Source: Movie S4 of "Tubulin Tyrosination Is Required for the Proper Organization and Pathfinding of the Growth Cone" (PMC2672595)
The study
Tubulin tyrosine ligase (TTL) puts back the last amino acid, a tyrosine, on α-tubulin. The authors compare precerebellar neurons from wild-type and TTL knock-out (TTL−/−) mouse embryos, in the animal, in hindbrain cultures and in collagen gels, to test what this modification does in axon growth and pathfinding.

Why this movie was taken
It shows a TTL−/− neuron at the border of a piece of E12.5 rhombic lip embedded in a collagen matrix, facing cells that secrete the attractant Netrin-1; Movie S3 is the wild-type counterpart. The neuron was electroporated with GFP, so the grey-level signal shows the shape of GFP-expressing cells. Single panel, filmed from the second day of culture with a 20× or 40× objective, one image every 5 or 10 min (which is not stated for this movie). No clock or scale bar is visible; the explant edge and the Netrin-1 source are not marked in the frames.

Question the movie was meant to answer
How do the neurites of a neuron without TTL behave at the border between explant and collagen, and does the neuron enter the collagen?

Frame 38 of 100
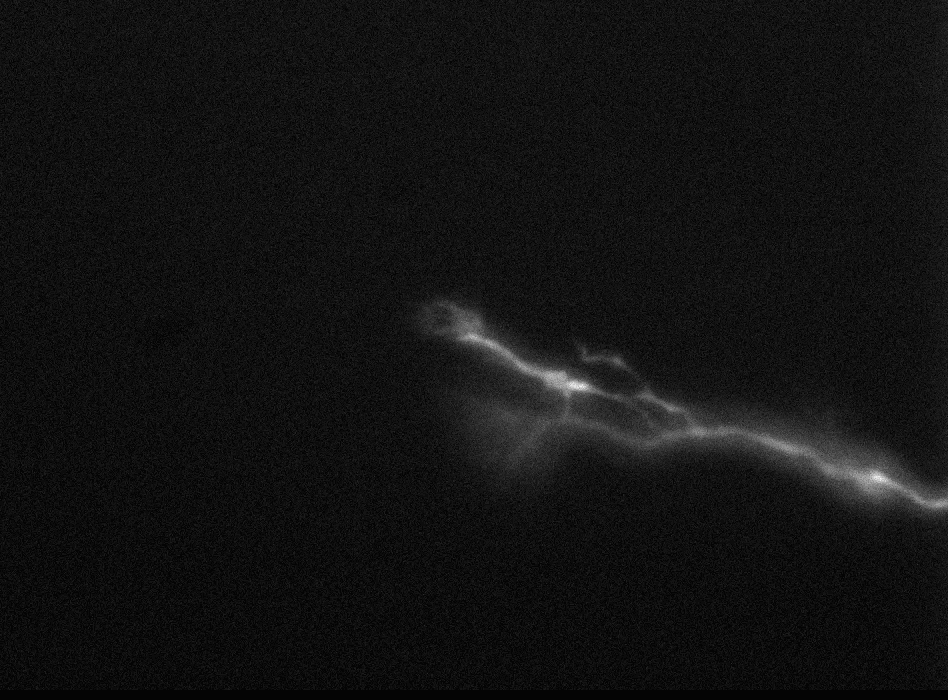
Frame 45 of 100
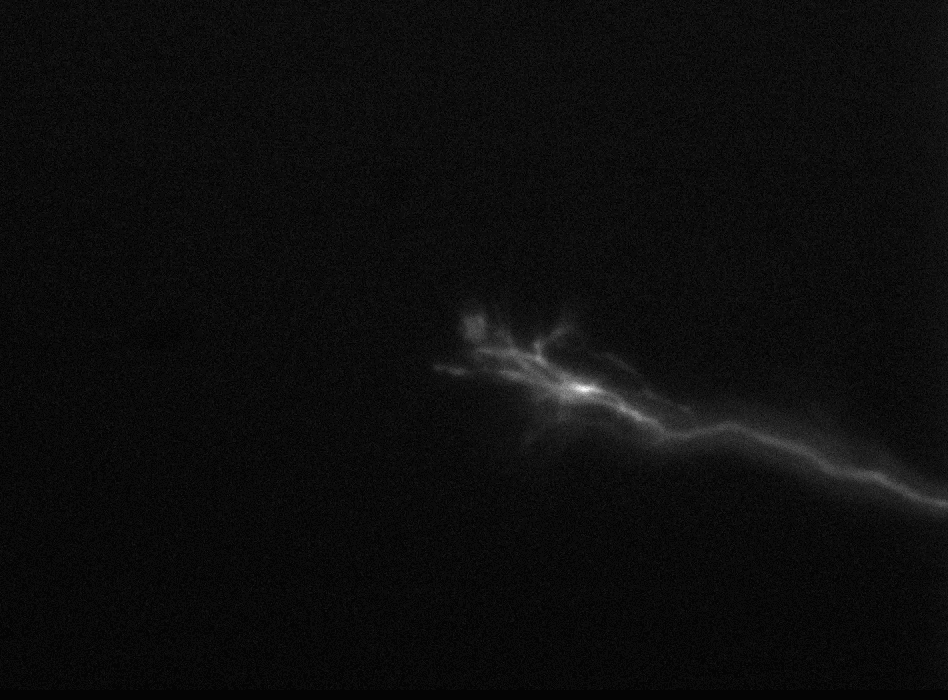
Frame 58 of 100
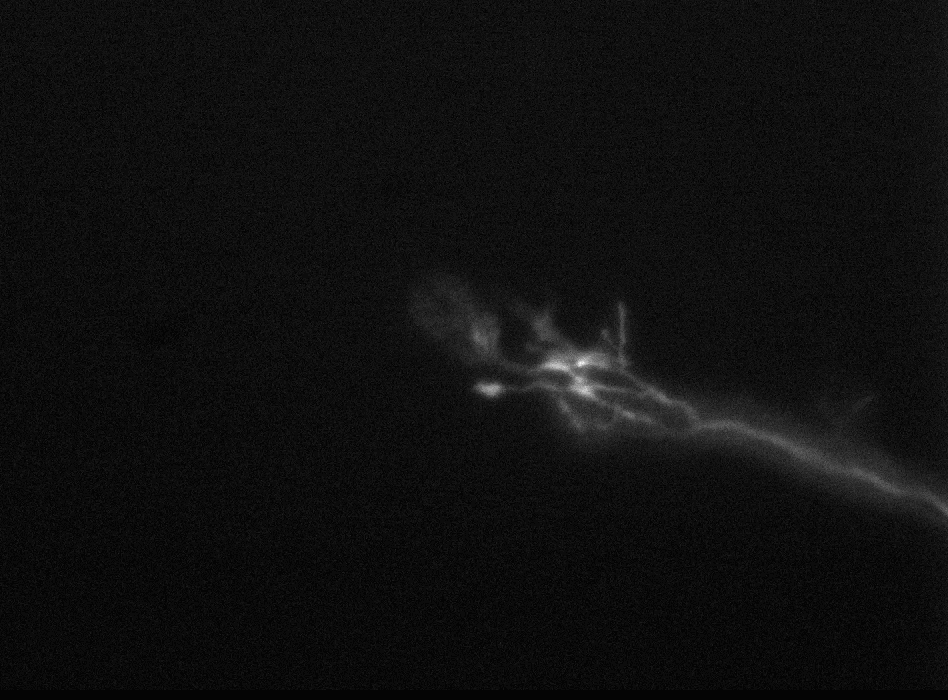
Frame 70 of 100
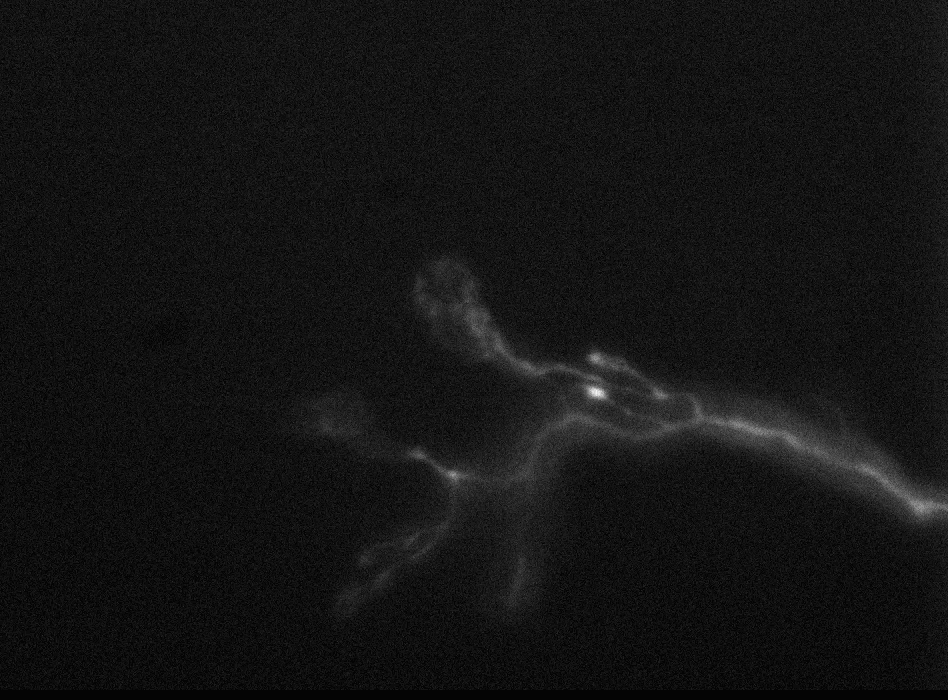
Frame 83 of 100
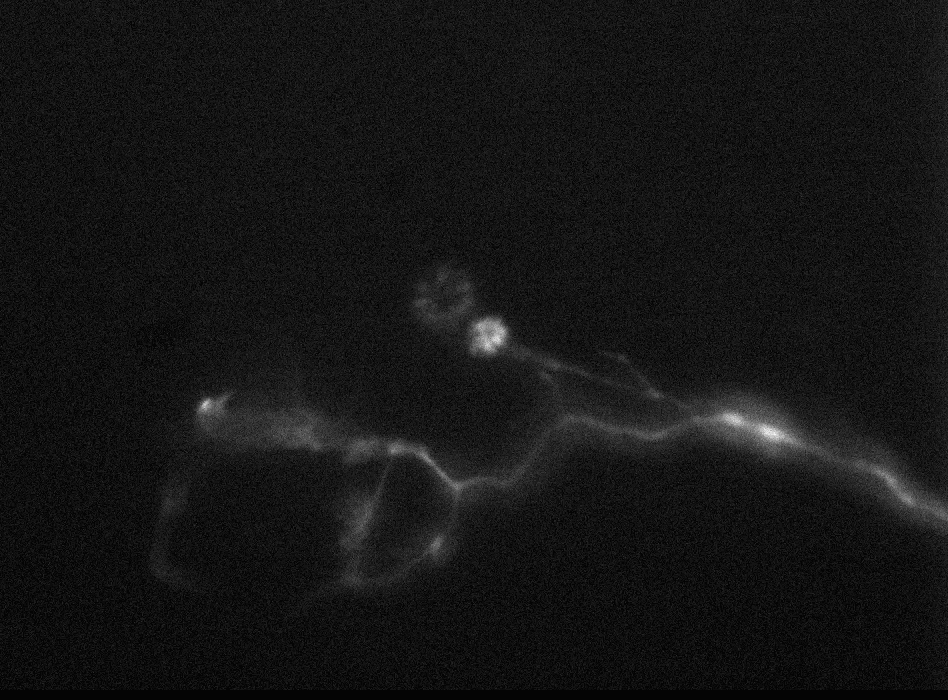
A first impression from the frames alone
A cross-link marks the same shaft point and the shaft sharpens into a vertex there. At frames 38-40 a short bridge runs from the node to the curved process. At frames 80-100 a thin strand again joins the abandoned upper branch to the lower shaft at nearly the same point. The shaft there is a rounded crest at frames 74-80 and a pointed vertex by 93-100, and the next trough also becomes more V-shaped. A link under tension would pull the shaft into such a vertex, as in zippering axon networks. This suggests that a failed branch stays mechanically coupled to the axon that replaced it. The alternative is that the shaft shortens between fixed adhesions, which would sharpen both bends without a pulling link. Whether the bridge persisted between the two periods is not clear.

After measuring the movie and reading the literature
A thin strand meets a growing nerve kink
In one mutant mouse nerve fibre, a hair-thin strand runs from a stalled branch to the branch that replaced it, and that branch kinks more and more sharply where the strand lands, though whether the strand pulls it was not tested.

First, what is missing. The claim that the strand pulls the shaft needs proof of contact in depth and a cut of the strand; neither can be had from this single-plane file. The one dynamic test available, whether strand straightness and kink angle vary together from frame to frame, was negative after detrending (rho 0.20 and 0.08). The case is one cell with two link episodes, one of them measured.

What is seen is solid. In frames 38-43 a short bridge joins the bright node to a curved lower process, which peaks where the bridge lands. Both are then unresolved in 47-54. From about frame 70 a thin strand runs from the stalled upper branch to the new lower shaft, landing within about 10 px of the old spot, above null in 30 of 31 frames. The shaft angle there falls from 140° to 108° and the crest rises about 8 px net towards the strand, while the strand loses its bow. A control bend on the same shaft does not sharpen, and stable shaft width argues against a focus artefact.

The cause is less clear. A taut strand would give this Y shape, and the shaft's path lengthens, which speaks against shortening between fixed adhesions. But the next trough moves down and left and sharpens in the last four frames, with no strand seen there. A shaft with excess length buckling into a zigzag would do that. The upper strand hardly moves, a debris ring in the gel shifts 12-15 px at frames 90-91, and before frame 82 the sharpest bend was often beside the landing point. I put pulling at about 45% and buckling at about 25%.

The source paper holds part of this. Fig 5D shows the same cell, and the last of six drawings in Fig 5D' includes the strand and pointed shaft, without comment in the passages read. These panels are cited to Movie S2, so the movie files appear swapped, and this is presumably a cell growing in collagen.

Thin lateral protrusions that pull neighbouring axon shafts are already described in olfactory explant cultures (PMC5478281). What is left as new is the arrangement: a stalled branch linked to its successor. None of 3 other movies could test it, so nothing can be said about loss of TTL.

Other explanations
1. Slack or extra shaft length makes the shaft buckle into a deeper zigzag between anchors. For: contour length 234 to 250 px; crest goes up while trough goes down and sharpens. Against: trough angle is flat until 97 while the crest sharpens from 83-91; left bend is unchanged. About 25%. Added on re-check.
2. Local gel deformation carries ring, link and crest together. For: the debris ring moves about 12-15 px up at frames 90-91. Against: strand and blob between them move at most 7 px, and the crest keeps sharpening in 97-100. About 12%.
3. Focus change or 3D tilt. For: brightness step at 89, single plane. Against: stable width, gradual course. About 10%.
4. Fixed collagen obstacle or old track sets the bend. For: the first process peaked near the same spot. Against: the crest moves. About 5%.
5. Shaft shortening between fixed adhesions (the first reader's alternative). Contour length rises instead of falling, so not supported in projection. About 3%.

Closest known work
PMC5478281 (opened, passages): mouse olfactory explant axons. Zipper vertices settle by balance of tension and adhesion, and thin lateral protrusions attach to nearby axons and pull on them (Fig 4G legend, text read, picture not seen). Same: thin strand between shafts and a vertex. Differs: networks of many axons; here apparently two branches of one GFP-labelled TTL-/- axon, one stalled, with the kink followed in time. Left as new: only that arrangement.
PMC4699001 (not opened, abstract start only): axon zippering and its model.
PMC2672595 (source, opened): draws strand and kink in one drawing.

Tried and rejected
Shaft shortening: contour rises. Drift as the whole cause: landmarks differ. Focus as the whole cause: width stable. Frame-by-frame coupling of link straightness and angle: not found. Persistence of the first bridge through 47-57: not seen. Claim that nearby points do not move: withdrawn, because the trough moves 5 px down and 11 px left. Claim that the link shortens on its own: weakened, because chord depends on crest position and was already 39-40 px in frames 72 and 77. Ring/blob tracking in a check used a wrong window; a check failed; ring registration in a check was replaced by a check.

